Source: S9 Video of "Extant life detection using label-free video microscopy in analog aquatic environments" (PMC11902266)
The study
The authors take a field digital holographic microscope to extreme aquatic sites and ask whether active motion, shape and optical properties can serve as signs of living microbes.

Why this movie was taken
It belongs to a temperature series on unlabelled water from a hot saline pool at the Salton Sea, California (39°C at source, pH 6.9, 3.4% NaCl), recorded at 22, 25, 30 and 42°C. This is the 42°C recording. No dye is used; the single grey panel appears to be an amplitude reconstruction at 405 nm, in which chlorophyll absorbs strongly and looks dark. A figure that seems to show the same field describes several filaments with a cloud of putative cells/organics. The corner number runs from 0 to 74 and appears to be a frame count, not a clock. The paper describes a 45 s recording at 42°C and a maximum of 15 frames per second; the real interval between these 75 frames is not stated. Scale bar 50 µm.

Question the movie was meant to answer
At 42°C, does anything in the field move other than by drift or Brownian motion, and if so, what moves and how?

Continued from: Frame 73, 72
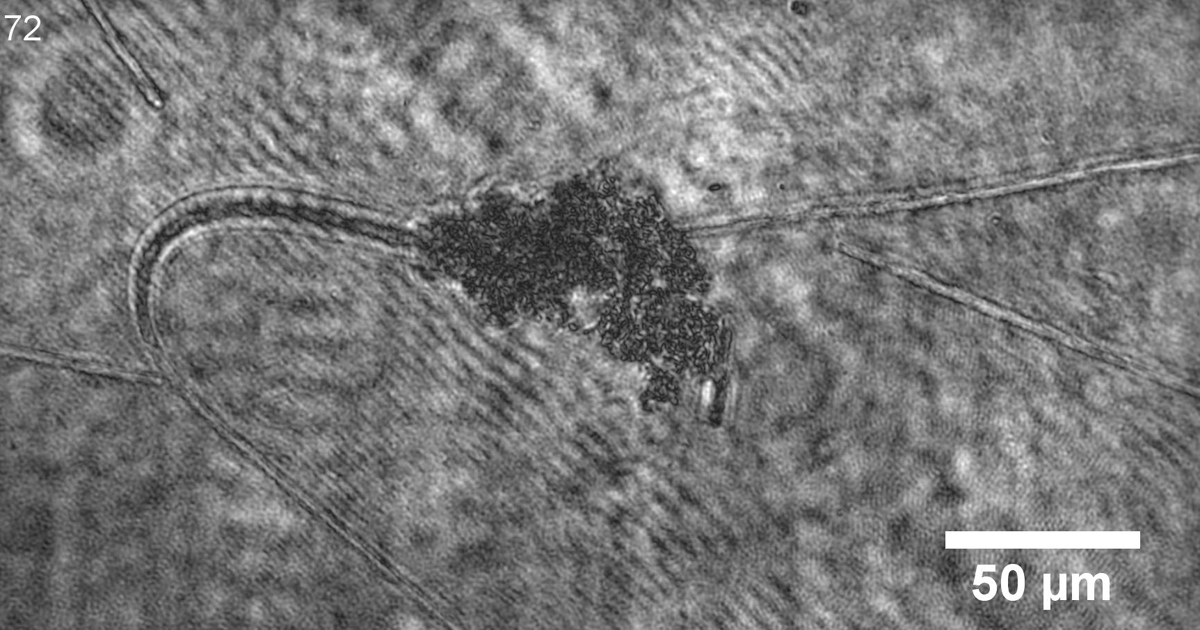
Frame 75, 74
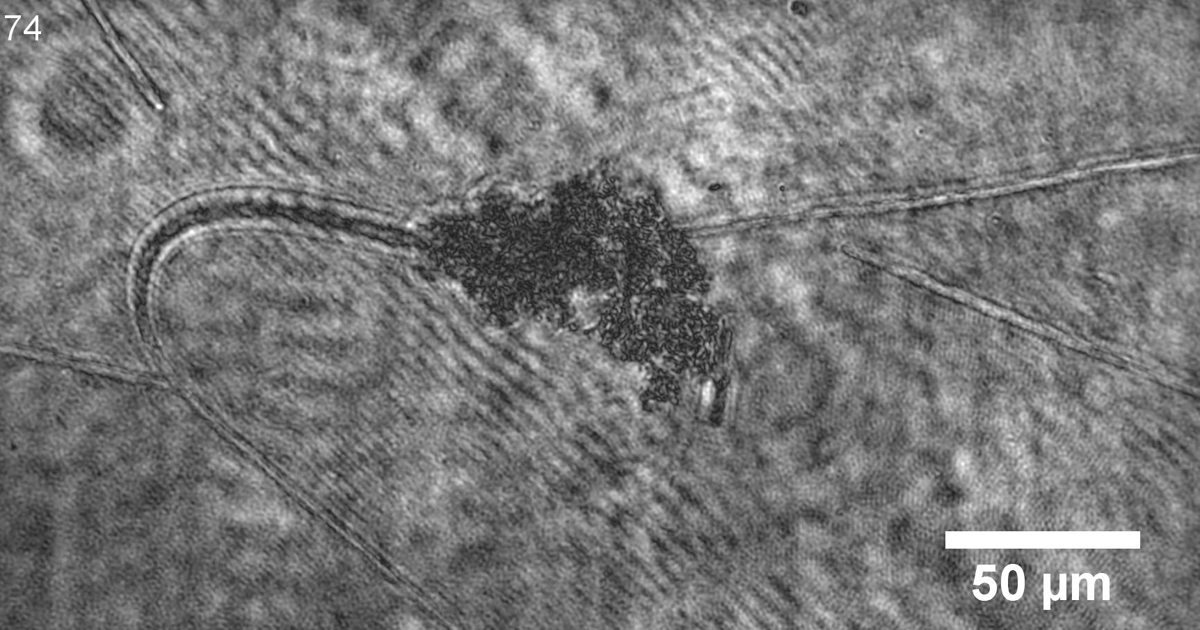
The filaments remain active to the last frame, each in its own way. The filament outside the loop keeps pushing along the hairpin's thin limb in projection, its tip gaining about 1.5 µm while its stretch at the field's edge swings only about 1 µm more, so the pivoting has faded into mostly lengthwise advance. The limb shows no clear dent, so contact stays unproven. The free filament beyond the hairpin advances about 1 µm, and the far-side one backs away by about 1 µm. Both follow the heading of the loose specks but go about twice as far as their usual pace over two frames, so the weak current could help without explaining all of it. The clump holds still.

The hairpin's bend bows out by less than 0.5 µm more, without clear core advance.

Over the whole recording the hairpin's bands have moved roughly 8 µm away from the clump as the loop grew, so feeding from the clump side is now the best reading. The specks show a slow current in one unchanging direction, whereas the free filaments pause, reverse and often travel against it. Self-driven gliding and flexing at 42°C therefore explain the movement better than drift or Brownian motion. Local eddies remain possible, and the motors, perhaps pili, were never seen.

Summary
The pool water holds several long filaments, probably cyanobacteria, around a clump of putative cells and organic matter. In gliding cyanobacteria generally, cells in a chain push together and can pause or reverse; the source of the force is debated (PMC11178357).

A weak, steady current runs past the clump from the hairpin side to the far side: loose specks creep together by about 0.2 µm per frame, most by 12–17 µm over the recording. The free filament beyond the hairpin did not follow it. It withdrew about 4 µm by clock 15, returned to its start by clock 23, withdrew about 9–10 µm by clock 49, then came back about 6 µm by clock 74. The far-side free filament shuttled back and forth over about 4.5 µm. Another filament entered the field around clock 21; its tip travelled roughly 45 µm by clock 74, perhaps 30 µm of it lengthwise, while it pivoted, although focus added some apparent length.

The hairpin's arch rose 6–9 µm, mostly before clock 37, and its outer bend bowed about 6 µm, steadily from about clock 30. The clump edge drew back about 4 µm along the filament between clocks 0 and 19. Bands along the arch moved about 4.5 µm away from the clump by clock 19 and roughly 8 µm by the end, as the loop lengthened. This supports a chain sliding out of the clump, although rotation of oblique bands can mimic part of it.

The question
Partly answered, in favour of active movement. At 42°C filaments glide lengthwise, pause, reverse, pivot and flex, while most of the clump stays in place. Clocks 15–19 show one free filament reversing. Clocks 26–30 show two backing away from the clump, and clocks 52–56 two moving toward it, from nearly opposite directions. At clocks 37–49 one travels steadily against the specks. A one-way current cannot produce this, and Brownian motion should barely shift such long chains. The outside filament is a weaker case: its advance shares the current's general heading, although it is two to three times faster.

In the study's own 22°C recording, captioned as showing no motility, filaments also shift by micrometres, but smoothly and without the repeated reversals seen here. Displacement alone is therefore not a sign of life; reversal and independent timing are. Local eddies, pulling by hidden parts and focus changes are not excluded. There is no killed control here, the frame interval is unknown, and motors are not resolved. One movie also cannot show how temperature changes motility.

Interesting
1. The short filament below the clump shortens by about 1.5 µm near clock 6, slowly re-extends by clock 30, then draws in by about 3 µm by clock 44. It was lengthening while the hairpin grew fastest, so the two are probably not simply two ends of one chain sliding through the clump. I am fairly sure of the movements but not of their cause. Chlorophyll fluorescence with optical sectioning could trace the chain.

2. The long pale filament leaving the clump's far side hardly moves while others do. It could be stuck, resting, dead or an empty sheath. I am fairly sure it is still, but unsure why. Viability and sheath stains, followed by longer tracking, would separate these.

3. The hairpin's bend bows about 2.5 µm outward between clocks 52 and 74 and speeds up late. The speed-up starts slightly before the outside filament's tip meets its limb in projection, so contact is unlikely to be the trigger, although depth is unresolved. Numerical refocusing of the holograms could test contact; many filmed encounters, with tracer beads to map flow, could test a response.

